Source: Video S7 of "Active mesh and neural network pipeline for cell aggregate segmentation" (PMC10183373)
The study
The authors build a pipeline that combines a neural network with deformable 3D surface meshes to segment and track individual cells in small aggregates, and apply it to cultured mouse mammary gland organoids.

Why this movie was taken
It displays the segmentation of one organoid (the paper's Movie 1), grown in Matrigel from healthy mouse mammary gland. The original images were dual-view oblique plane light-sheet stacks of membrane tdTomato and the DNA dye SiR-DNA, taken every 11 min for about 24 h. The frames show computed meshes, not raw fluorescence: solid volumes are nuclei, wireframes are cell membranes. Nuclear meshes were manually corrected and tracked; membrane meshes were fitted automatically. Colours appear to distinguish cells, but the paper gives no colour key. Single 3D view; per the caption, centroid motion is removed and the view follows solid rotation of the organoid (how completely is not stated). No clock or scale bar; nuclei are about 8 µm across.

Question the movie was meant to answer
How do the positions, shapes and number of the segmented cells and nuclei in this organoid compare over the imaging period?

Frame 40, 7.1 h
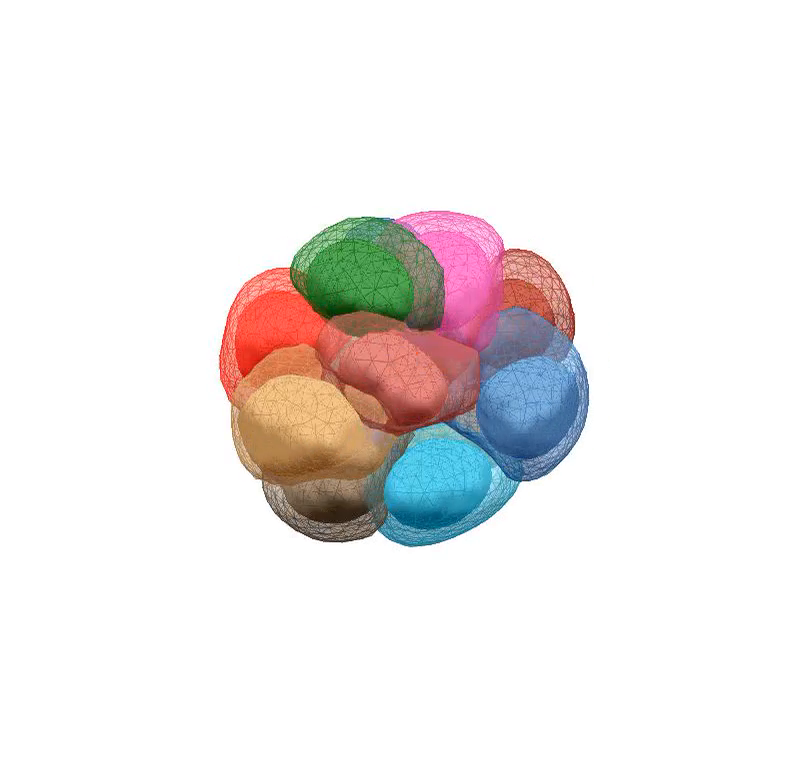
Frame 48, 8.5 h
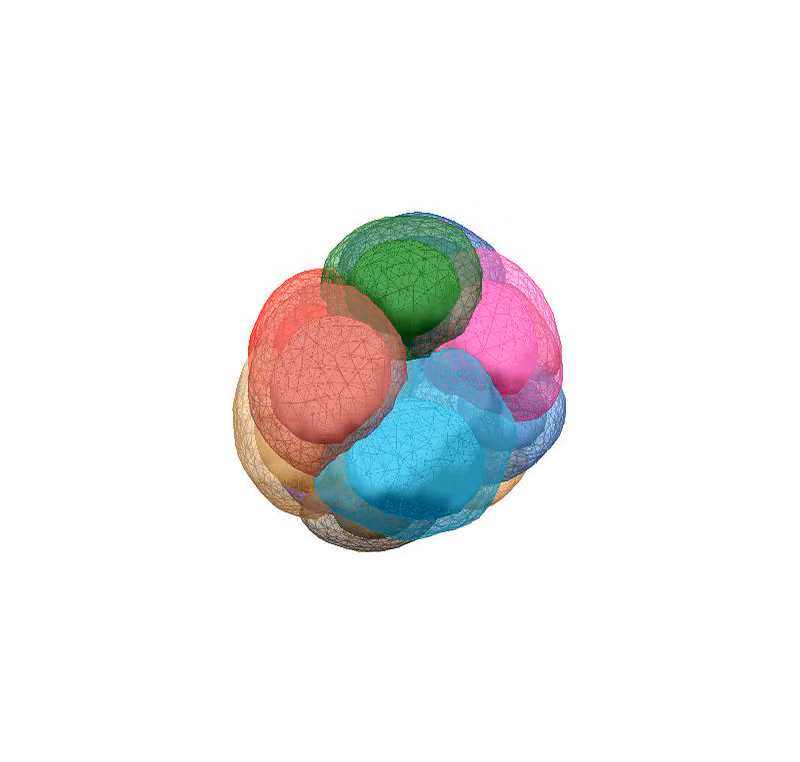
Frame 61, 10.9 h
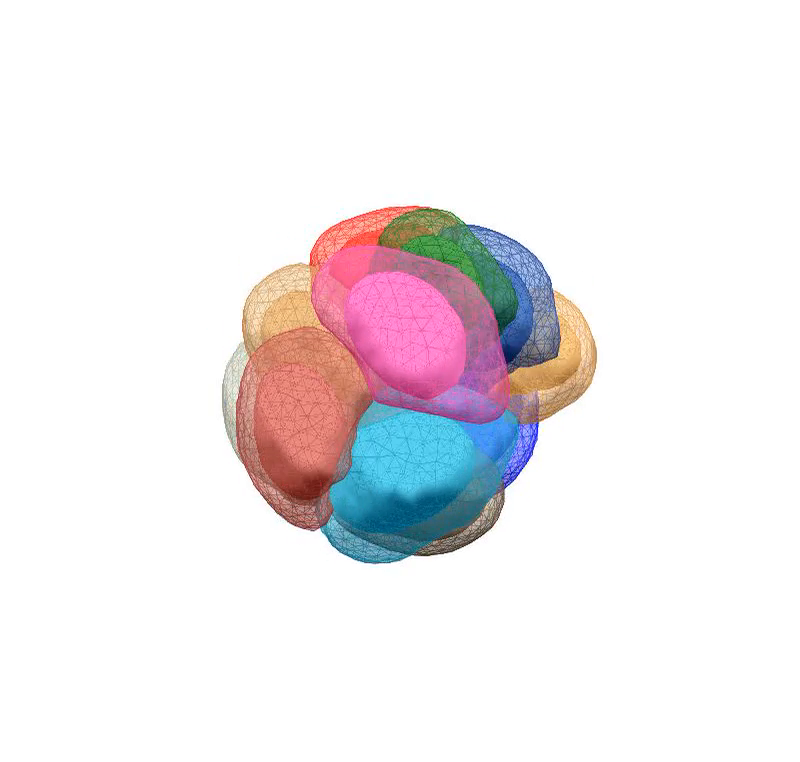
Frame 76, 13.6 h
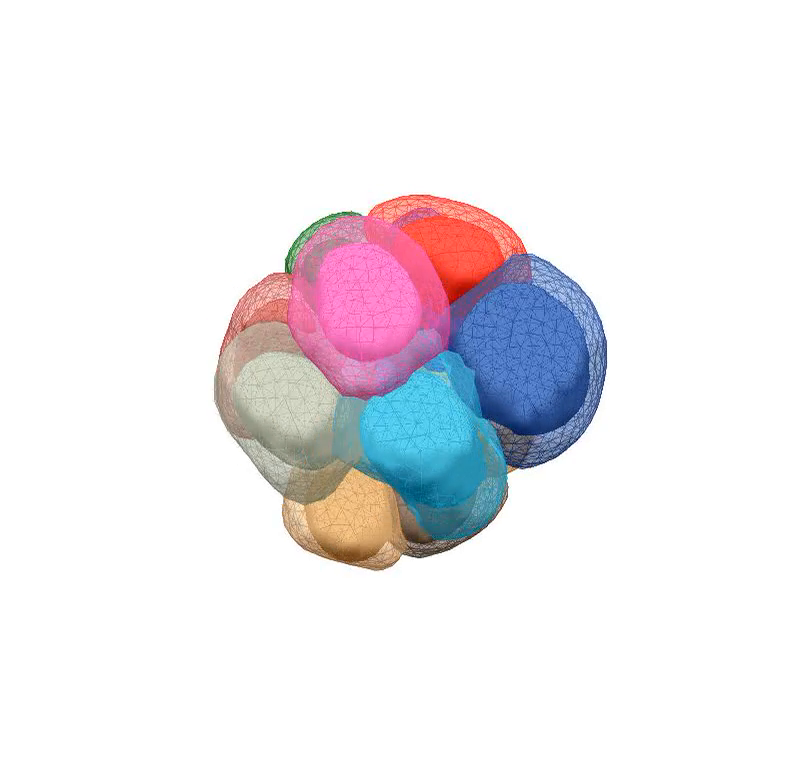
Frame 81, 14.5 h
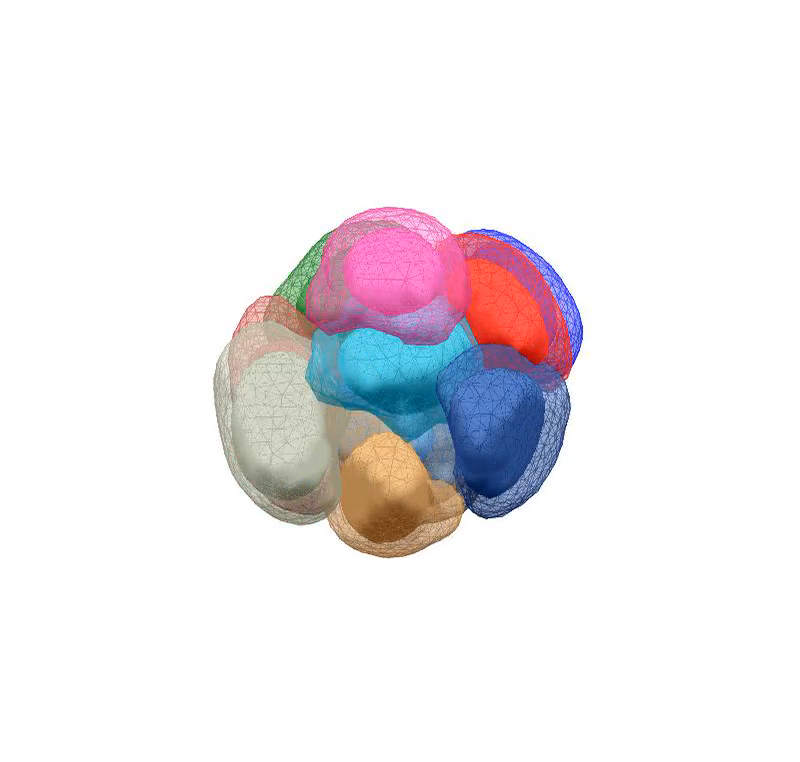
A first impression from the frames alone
Cells tunnel beneath neighbours from one face of the organoid to another. Seen: cells are covered by neighbours and then surface elsewhere, with narrow or bent nuclei as they emerge. The notes record that the first two were exposed on a different flank shortly before, and that the third showed its nucleus deep between cells. Inference: the core is a transit route, so no cell is committed to an inner or outer position. This differs from simple surface rotation and from radial sorting of a resident core. What drives a cell to leave matrix contact is unexplained; squeezing by neighbours and active burrowing both fit.

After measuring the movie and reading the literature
Two cells dip beneath neighbours in breast organoid
In one 13-cell mouse mammary organoid, two tracked cells slipped beneath their neighbours, with their nuclei briefly nearer the centre, and came back into view on another side; whether they lost contact with the gel was not measured.

First, what could not be tested: gel-facing area and true depth need the authors' meshes, and identity needs the raw stacks. Neither is available here. What can be tested is whether cells are only hidden by viewing angle, because Video S1 shows the same meshes from another viewpoint.

Two of the three named passages survive, 2 of 13 cells in one organoid. The salmon cell lies open on one face at 6.2-6.4 h, slides beneath cream and brown, and appears on a different flank by 7.1-7.3 h, its nucleus bent as it emerges. Two-view fitting puts its nucleus at 0.39 of the organoid radius at frame 39, 0.60 at 40 and 0.73 at 41. Only the outward half was measured. The green cell passes under the pink strap-like cell: about 0.65 at frames 111-118, 0.47 at 119, no outer face in S7 at 120-121, 0.51 at 124, and 0.70 at 129. Surface cells refitted without their own radius prior gave 0.56-0.93 in 45 fits.

Several measurements weaken this. Each cell is clearly below the control range at one frame only. Frame 119 has the worst fit, frame 124 is marginal, the key nuclei are partly hidden and were placed by hand, and salmon makes one large step (87 px) between frames 38 and 39. The angle between viewing axes was not computed.

The third passage is not confirmed. Orange stays exposed and slides along the surface; mid-blue jumps beside a hidden brown nucleus, so a swap remains open.

The interpretation reaches too far. Nuclear position is seen; loss of gel contact, cause and commitment are untested. Salmon appears to keep a trailing rim at frame 38 and has a new face at 39. Membrane meshes were not corrected. Squeezing and burrowing cannot be separated.

No repeat was confirmed in 3 other organoids, sampled sparsely: one candidate in Movie 3, none established in Movies 4 and 6.

The source paper plots speed and cell number and calls the organoids highly dynamic; the figures of this experiment (2, 5, 6, 7) show no radial analysis. The nearest paper opened, PMC10903482, reports collective migration and rotation in mammary organoids. A closer one by title, PMC3403234, was not opened. This is best taken as a modest new case of known mammary cell rearrangement.

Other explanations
1) Viewing-angle occlusion of a cell that stays at the surface: about 15%. Against: radii 0.39 and 0.47 versus controls 0.56-0.93. For: each rests on one frame with a partly hidden nucleus, and the frame 119 fit is poor. For orange at 14.5 h this is the right answer.
2) Track identity swap: about 15% for salmon and green, about 40% for mid-blue. Against for salmon: a followable S1 path. For: the 87 px step at 38-39. Nuclear tracks were manually corrected but raw images cannot be checked here.
3) Nucleus moves inward while the cell keeps outer contact: compatible with all the data and overlapping with the main explanation; cannot be excluded, since nuclear radius is about 0.3 of organoid radius.
4) Membrane-mesh error: membranes were fitted automatically with no correction, so covered/exposed by membrane is weak evidence.
5) Solid rotation alone: cannot change a radius or a neighbour, so it fails if the fits are right.
6) Active burrowing versus passive squeezing: not separable.

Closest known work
Nearest opened: PMC10903482 (keyword passages only), human mammary organoids with tracked nuclei, collective back-and-forth migration in branches and rotation in alveoli. Same: tracked mammary cells moving collectively. Different: the passages read do not describe a single cell leaving and regaining the surface of a small cluster. Also opened: PMC7373425 (keyword passages), mouse mammary acini of about 15 cells around a small lumen, light sheet; same size class, about oncogene induction; no such passage in what was read. Not opened, known only from the reference list in a check: PMC3403234 (Ewald 2012, individual cell migration within the epithelium, by title the nearest known kind), PMC2773823 (mammary cell rearrangements), PMC3277511 and PMC3538193 (rotation of breast cell groups). Not opened, from searches: PMC10112963, PMC10300433, PMC12746711, PMC8570695. Left as new: only a rough radius trace for two cells in one 13-cell organoid.

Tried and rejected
Hue masks as a depth measure: rejected, because translucent meshes tint hidden nuclei; low green counts in both views also occur at frames 71-74 and 113. Kept only as a visibility count in S7. 3D fit of the 14.5 h event: not attempted, as the views look similar and brown and mid-blue are mostly hidden. Orange rejected as a tunneller. Movie 6 gold over brown at frames 45-50 rejected as a transit, both stay visible. Absolute speed not given: no scale bar. An unsupported line in my first report, that frame 124 is clearly outside the control range, is withdrawn as marginal. Eight title-and-abstract searches found no direct match.

